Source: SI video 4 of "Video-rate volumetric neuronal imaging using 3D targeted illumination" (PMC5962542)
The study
The authors build a widefield fluorescence microscope that sweeps its focus through a volume within one camera exposure (extended depth of field, EDOF). A digital micromirror device can restrict the light at each depth to sample structures previously mapped as in focus (targeted illumination, TI), instead of lighting the whole field (uniform illumination, UI).

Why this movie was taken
To compare UI and TI in living brain. The striatum of an awake, head-fixed mouse (female C57BL/6) is imaged through an implanted window after injection of AAV9-Syn-GCaMP6f, a neuronal calcium sensor (brighter when calcium rises). UI and TI exposures were interleaved. Layout: top left UI, top right deconvolved UI, bottom left TI, bottom right deconvolved TI, all of the same region, in greyscale. Each frame is a single-shot EDOF image of about 500 x 500 x 200 µm; TI used 20 patterns. Acquired at 10 Hz, 40 ms effective exposure, for 4 min; the printed clock runs from 0 to 239 s. The file has fewer distinct frames than 10 Hz would give, so the displayed interval is uncertain. No scale bar.

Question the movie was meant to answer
How do the image and the visible calcium signals of the same region compare between the two illuminations, before and after deconvolution?

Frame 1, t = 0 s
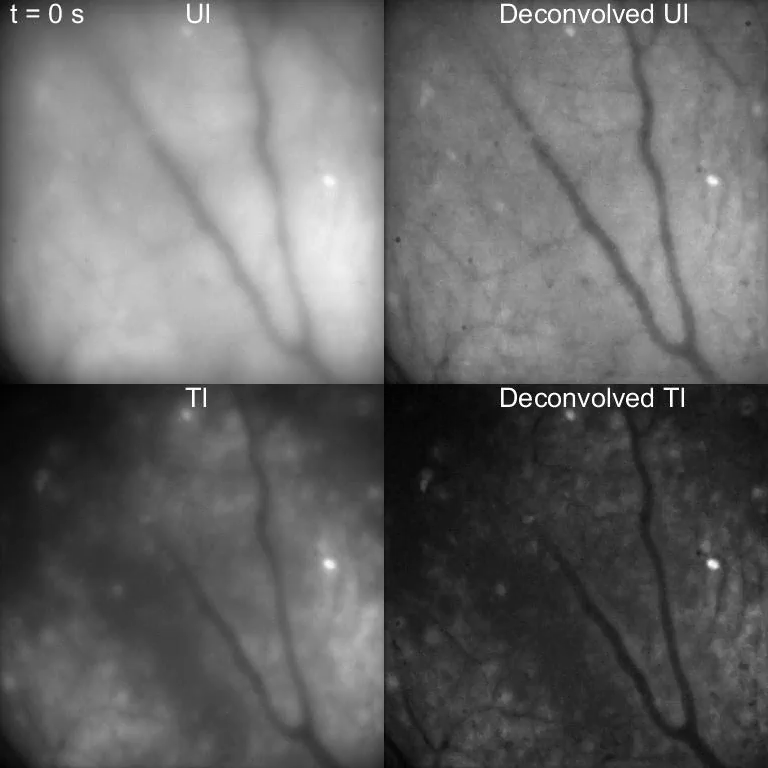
Neurons of the striatum fill this volume, and the synapsin promoter makes them carry GCaMP6f, whose fluorescence rises when spikes open calcium channels and fades as calcium is pumped out and buffered. From other work, most striatal neurons are GABAergic spiny projection neurons that stay hyperpolarised and nearly silent until cortical and thalamic inputs converge, often around movement, so sparse, brief flashes of somata are expected in this awake mouse. Their dendrites and axons form a neuropil that also glows.

Two vessels join in a Y and stand out dark, because blood carries no sensor and haemoglobin absorbs light; finer branches emerge after deconvolution. One soma-sized body to the side of the Y is far brighter than its neighbours in all four views. It may be active, or an overfilled cell with permanently high calcium; one frame cannot decide. Elsewhere the tissue sits at a diffuse baseline, with few distinct somata.

Under uniform light, glow from neuropil and out-of-focus cells veils the somata, whereas targeting lets several faint ones emerge. Dark tissue under TI partly reflects withheld light, so it does not mean silent neurons. The test is whether calcium transients in the same cells stand out better with TI.

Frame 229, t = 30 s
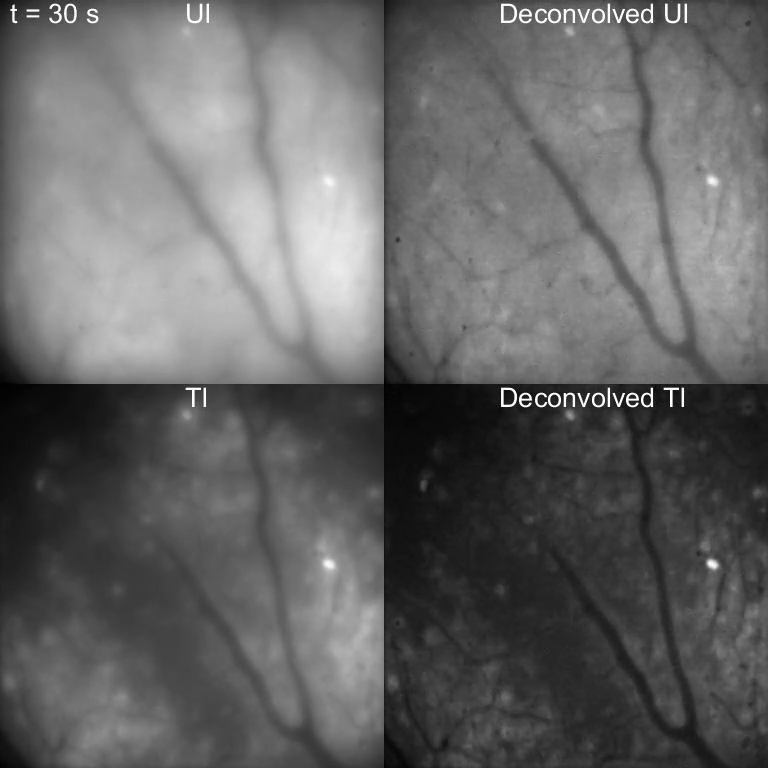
The bright soma beside the Y holds its level to within a few percent over these 30 s. GCaMP6f signals from brief spike bursts usually fade within about a second, so chronically high calcium or heavy sensor loading is likelier than a transient, and separate bursts would have made it fluctuate.

Other neurons do fire, briefly. At the start, an edge cell beyond the arm away from the bright cell (the open arm) and a second soma nearer that arm lose a raised signal within about 1 s, so calcium was already falling in both. At 4.5 s a soma farther beyond the open arm and one on the bright cell's side near the junction brighten for under half a second, and a spot beside the junction does so at 26 s. Each rise appears under both illuminations, which fits a few spikes in single cells. The soft glow between the arms at 30 s lasts one sampled moment, about 3% under uniform light and 2% under targeting, and is probably out-of-focus neuropil or a deep cell.

The middle of the arm nearer the bright cell widens by about 4%, the open arm by about 2%. This may be slow dilation, although drift in depth could mimic it.

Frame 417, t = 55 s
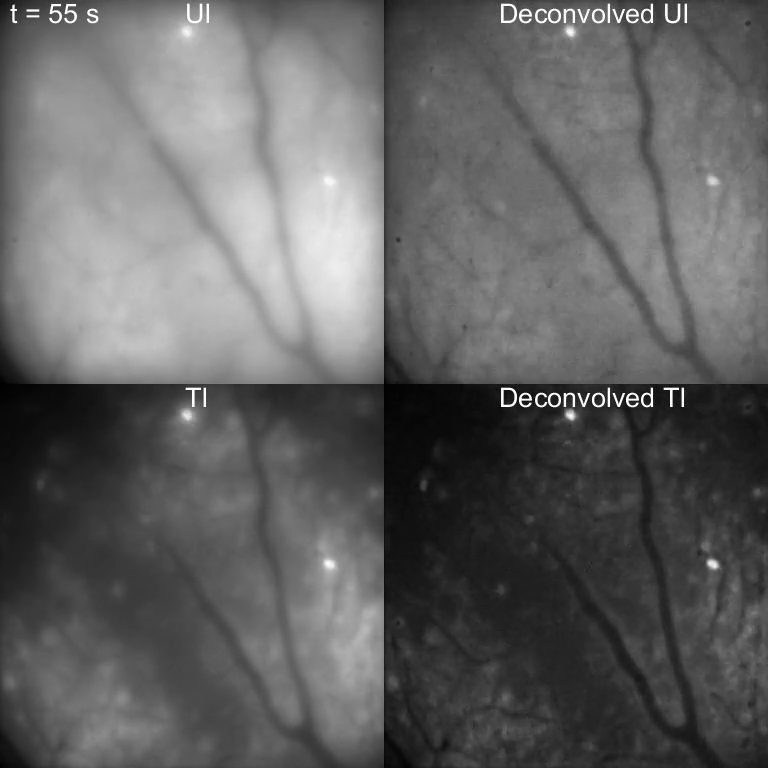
A neuron between the open arms of the Y has probably just fired a burst: its soma, faint until 55.0 s, starts to brighten at about 55.3 s and is strongly bright by 55.7 s in all four views. It was already visible as a dim body, so calcium rising in a cell that carried sensor explains the jump better than new expression. Seeing it in both interleaved exposures argues against an artefact of one illumination, and targeting sets it against much darker surroundings.

Other neurons fired earlier in the interval, in two groups. Around 37 s a soma far beyond the open arm nearly doubled in brightness after deconvolution under targeting, with others nearer that arm. At 40 s at least five somata, between the arms and on both sides of the Y, flashed within about 1 s and lost half their signal in roughly 0.4 s, again under both illuminations. Such brief shared firing fits the convergent cortical and thalamic drive that hyperpolarised striatal neurons need (PMC11057506).

The large burst differs: no neighbouring soma joins it. The chronically bright soma stays level once the display rescaling is allowed for.

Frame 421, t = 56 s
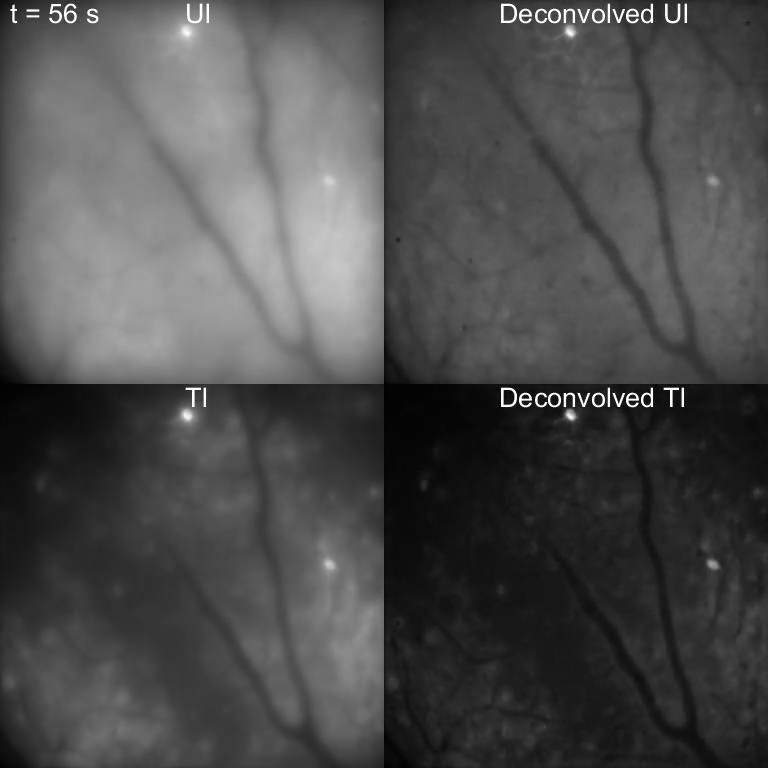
The neuron between the open arms of the Y is still gaining calcium, and the rise now shows in its processes. Thin branches, barely visible at 55 s, radiate from its soma in both deconvolved views and appear as a halo in the raw ones. Spikes probably travel back into the dendrites and open voltage-gated calcium channels there, with synaptic input perhaps adding to it. GCaMP6f normally peaks within a fraction of a second of a brief burst, so a signal still growing about 1 s later suggests continued firing. Some strands could belong to neighbouring neuropil, but their convergence on this soma favours its own arbor.

Deconvolution resolves the branches under both illuminations, so this detail does not depend on targeting alone.

The chronically bright soma looks dimmer, but so does all the tissue around it. Each panel is probably rescaled to the active cell, so this is not evidence that calcium fell elsewhere. No other soma clearly joins in.

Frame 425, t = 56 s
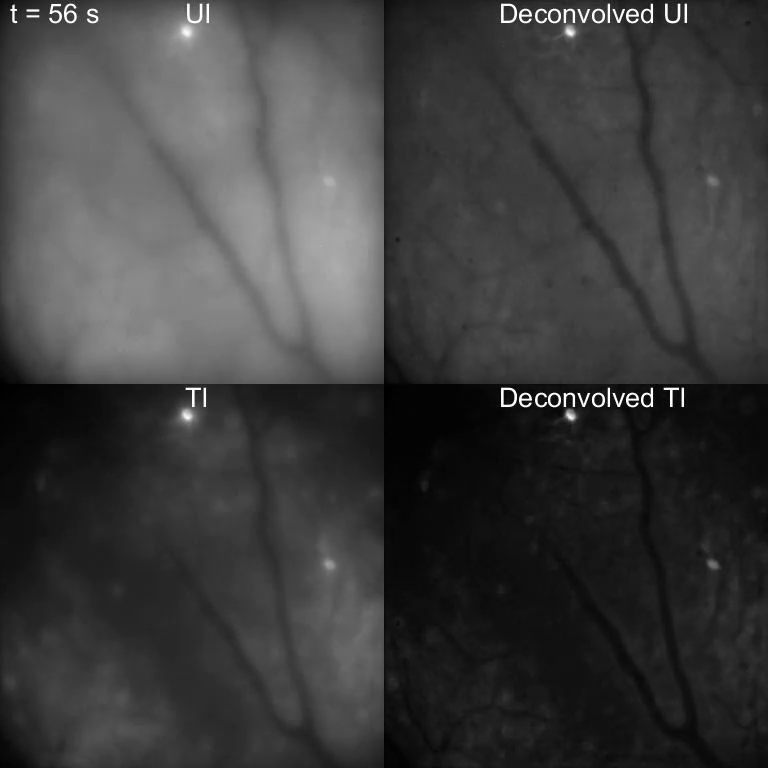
The neuron between the open arms of the Y is still accumulating calcium in its soma, but its dendrites have stopped rising. The soma holds the top of the brightness range in all four views while neuropil, vessels and the chronically bright soma dim together. Bleaching or a sudden rise in blood absorption would hardly dim everything except one cell this quickly, so the display is rescaling to a rising peak. With that scaling undone, the soma's rise grows by about half within this half second.

Its branches stay distinct in both deconvolved views, but over the same step their signal levels off: it slips slightly under uniform light and barely gains under targeting. Thin dendrites probably reached a balance between entry and extrusion early, whereas the larger soma, with less membrane for its volume, keeps filling. Continued spiking would explain the somatic gain, though slow sensor binding after a dense burst could prolong it. Somatic decay has not begun. No neighbouring soma brightens with it, so this burst still looks confined to one cell.

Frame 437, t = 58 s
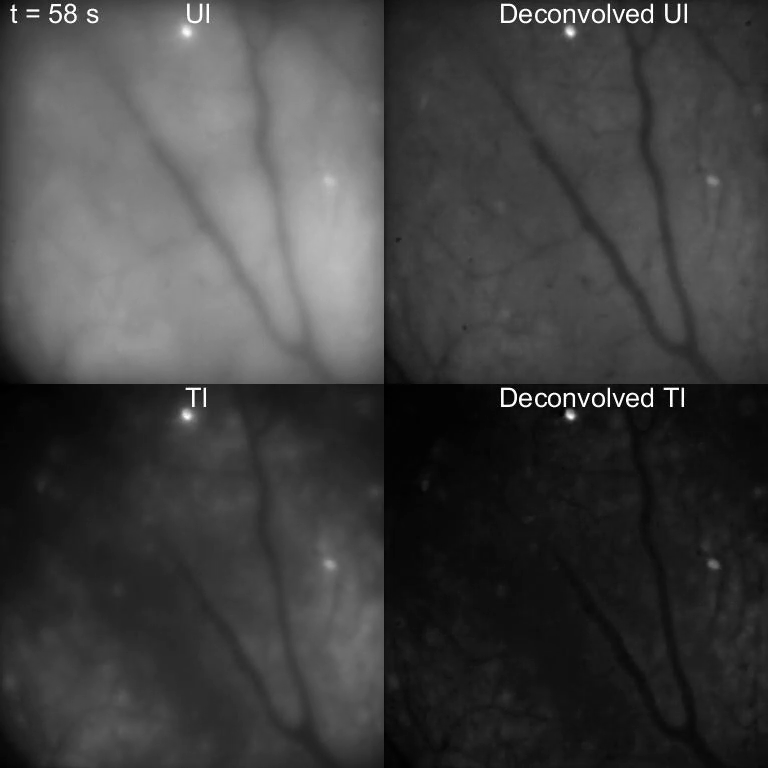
The active neuron between the open arms of the Y is probably starting to recover, with its dendrites ahead of its soma. The branches that radiated from the cell at 56 s have almost vanished in both deconvolved views by 58 s, although the surrounding neuropil is no dimmer, so rescaling alone cannot explain the loss. Thin dendrites have a large membrane area for their volume, so pumps can clear their calcium faster than the soma's, and fewer back-propagating spikes would let them fall first.

The soma still holds the top of the brightness range. The tissue around it sinks further near 57 s and then recovers, which suggests the soma's signal peaked around then and has begun to ease.

A small tissue or focus shift could also hide fine branches, since different capillaries sharpen in deconvolved UI. No neighbouring soma clearly flashes, and the chronically bright cell persists, so activity still looks confined to one neuron.

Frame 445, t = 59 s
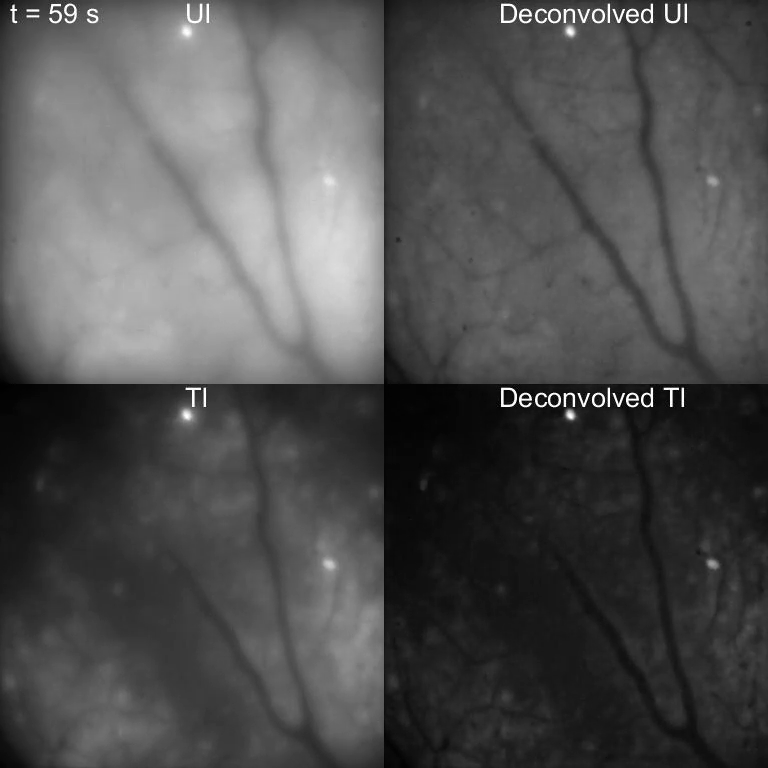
The active neuron between the open arms of the Y is clearing its calcium, which supports the earlier reading of recovery. Its soma still tops the brightness range, but neuropil, vessel shadows and the chronically bright cell all brighten together and steadily from 58 to 59 s in the four views. A real neuropil response would hardly lift a chronically bright soma in step with everything else, so the display is probably rescaling to a falling somatic peak.

The decline is gradual, without a renewed jump. GCaMP6f usually halves within a few hundred milliseconds after brief firing, so a soma still dominant here suggests a tapering spike train or a calcium load large enough to slow extrusion and buffering. Its branches do not reappear, consistent with dendrites having emptied first, though fine detail also depends on focus.

Faint somata re-emerge under targeting along with their surroundings, so this is not recruitment of new cells. The main vessels keep their calibre.

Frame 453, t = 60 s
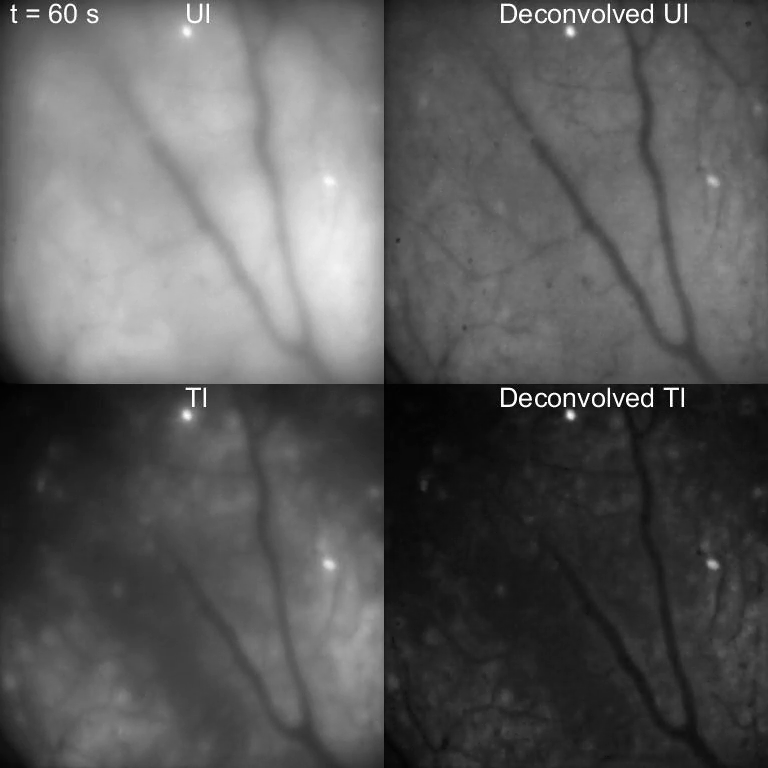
The active neuron between the open arms of the Y is still clearing calcium, slowly and without a new burst. Its soma remains the brightest point, but neuropil and the chronically bright cell climb together through the interval in the raw views, as expected if the display is rescaling to a falling somatic peak. The chronically bright cell has gained on it, most clearly under targeting.

By the printed clock, the cell first flared about 5 s ago, far longer than GCaMP6f takes to fade after a few spikes. The neuron is probably still firing at a falling rate, or its burst loaded more calcium than pumps and mitochondria can quickly remove; fluorescence alone cannot separate these.

Under uniform light, neuropil near the chronically bright cell now nearly matches the active soma on the display, whereas targeting keeps the waning soma well above its surroundings. No other soma flashes, and the main vessels keep their calibre.

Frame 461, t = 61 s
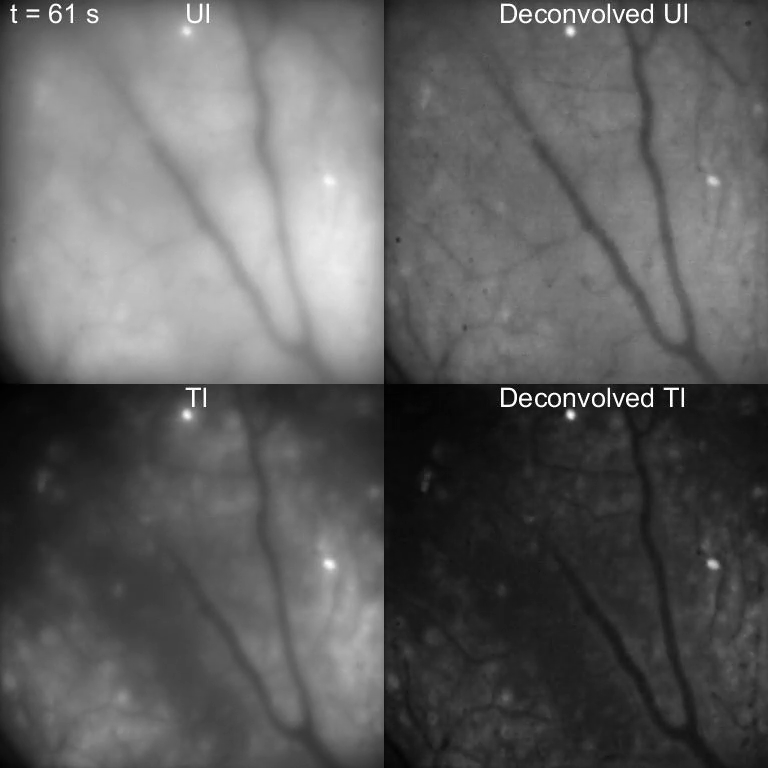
Other neurons join in while the large transient is still decaying. At 61.3 s three sites outside the Y, beyond the open arm, brighten in the same sampled moment. The edge cell, compact since the opening seconds, enlarges and gains about 55% after deconvolution under targeting and 19% under uniform light. Two soma-sized spots nearer the junction end, among the cells and capillaries, gain less, about 24% and 12% under targeting. All three rise under both interleaved exposures while the tissue around them holds steady, which favours real calcium entry, perhaps from a few spikes each, over an artefact of one illumination or display rescaling. The sharp common onset is expected if the cells share a brief excitatory drive, as the groups near 37 and 40 s may have done, although three weak events could coincide by chance.

The neuron between the open arms continues its slow recovery: its soma loses ground to the neuropil in raw UI, with no renewed burst or visible branches. The vessels show no abrupt change in calibre.

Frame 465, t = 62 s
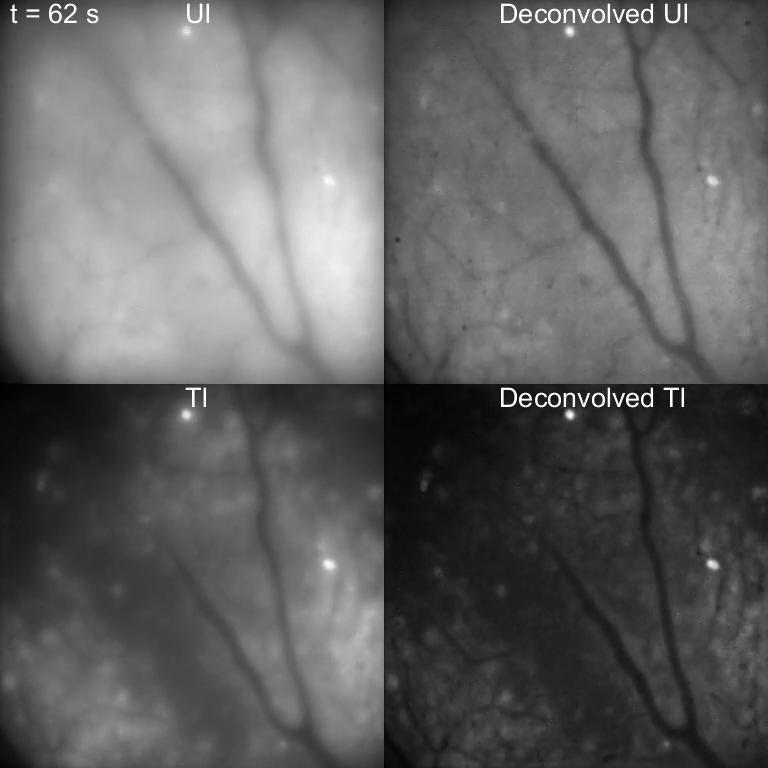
The three sites that brightened at 61.3 s are already losing calcium, as expected of neurons that fired briefly. The edge cell drops from about 55% above its resting level to 21% within 0.4 s and 12% by 62.1 s, and the two soma-sized spots nearer the junction end fall with it. All fall under both illuminations although the tissue around them holds steady, so rescaling would not explain it. This rapid fall fits a few spikes.

The neuron between the open arms keeps recovering much more slowly, at about a quarter of its peak rise. Its soma stands out less in raw UI, with no new burst or visible branches.

Two more spots appear by 62 s, one near the edge on the open-arm side and one beside the vessel junction. They gain about 25% and 40% after deconvolution under targeting, and about 8% and 11% under uniform light. Being shared by both exposures, they are probably further brief transients, and the junction spot flashed in the same way at 26 s.

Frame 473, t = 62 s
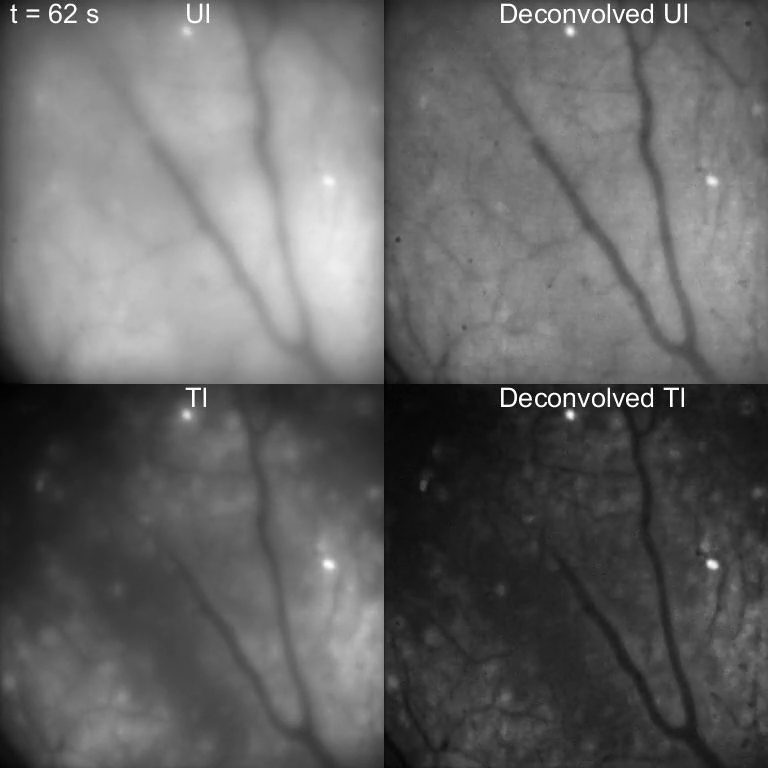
Calcium is still falling back toward baseline in the recently active cells, and no new burst appears. The neuron between the open arms of the Y loses a little more ground: its soma is down to about a fifth of its peak rise, is less prominent in raw UI, and under targeting the chronically bright cell now slightly outshines it. Its branches stay invisible. A smooth decline continuing several seconds after the flare suits pumps and buffers clearing a large load, with any residual firing now probably sparse.

The edge cell and the soma-sized spots beyond the open arm have returned to baseline under both illuminations, completing rises and falls of about 1 s. The spot beside the vessel junction drops from about 40% above rest to under 10% within 0.4 s and is gone soon after. Its second appearance at one site, in both exposures, makes a brief calcium transient likelier than a focus change. The main vessels show no abrupt change in calibre.

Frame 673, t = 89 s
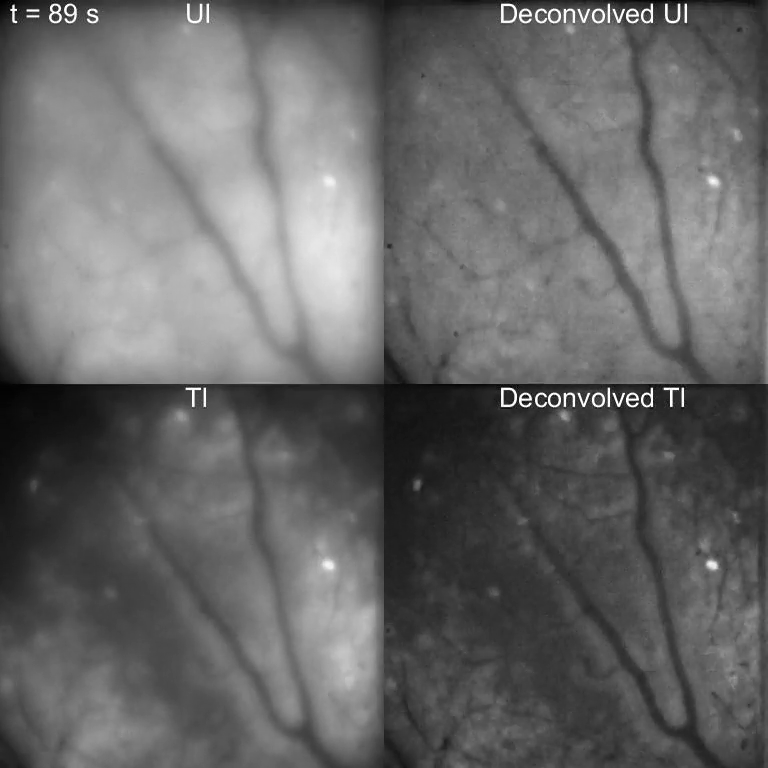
The neuron between the open arms of the Y returns to baseline, falling to a tenth of its peak rise by about 65.5 s and a twentieth by 67 s. So large a load clears completely, and the chronically bright cell persists unchanged.

Other neurons then fire in groups, under both illuminations. At about 78 s at least five somata flash together, most of them beyond the open arm. One appears as a ring after deconvolution under targeting, as expected of sensor kept out of the nucleus. From 84 to 87 s a soma far beyond the open arm doubles in brightness, cells on either side of the open arm join, and another beyond it stays bright for about 2 s, then fires again near 88–89 s. At 89 s a soma on the bright cell's side gains about 75%.

The brain starts to shift at about 84.5 s and moves strongly from 88.5 s. From other work, locomotion recruits striatal neurons in head-fixed mice (PMC11185645), so movement and firing may be linked here. Displacement also carries tissue across the targeted light: at 89.7 s an edge spot more than triples under targeting alone while the resting edge cell loses half its signal, so neither is calcium.

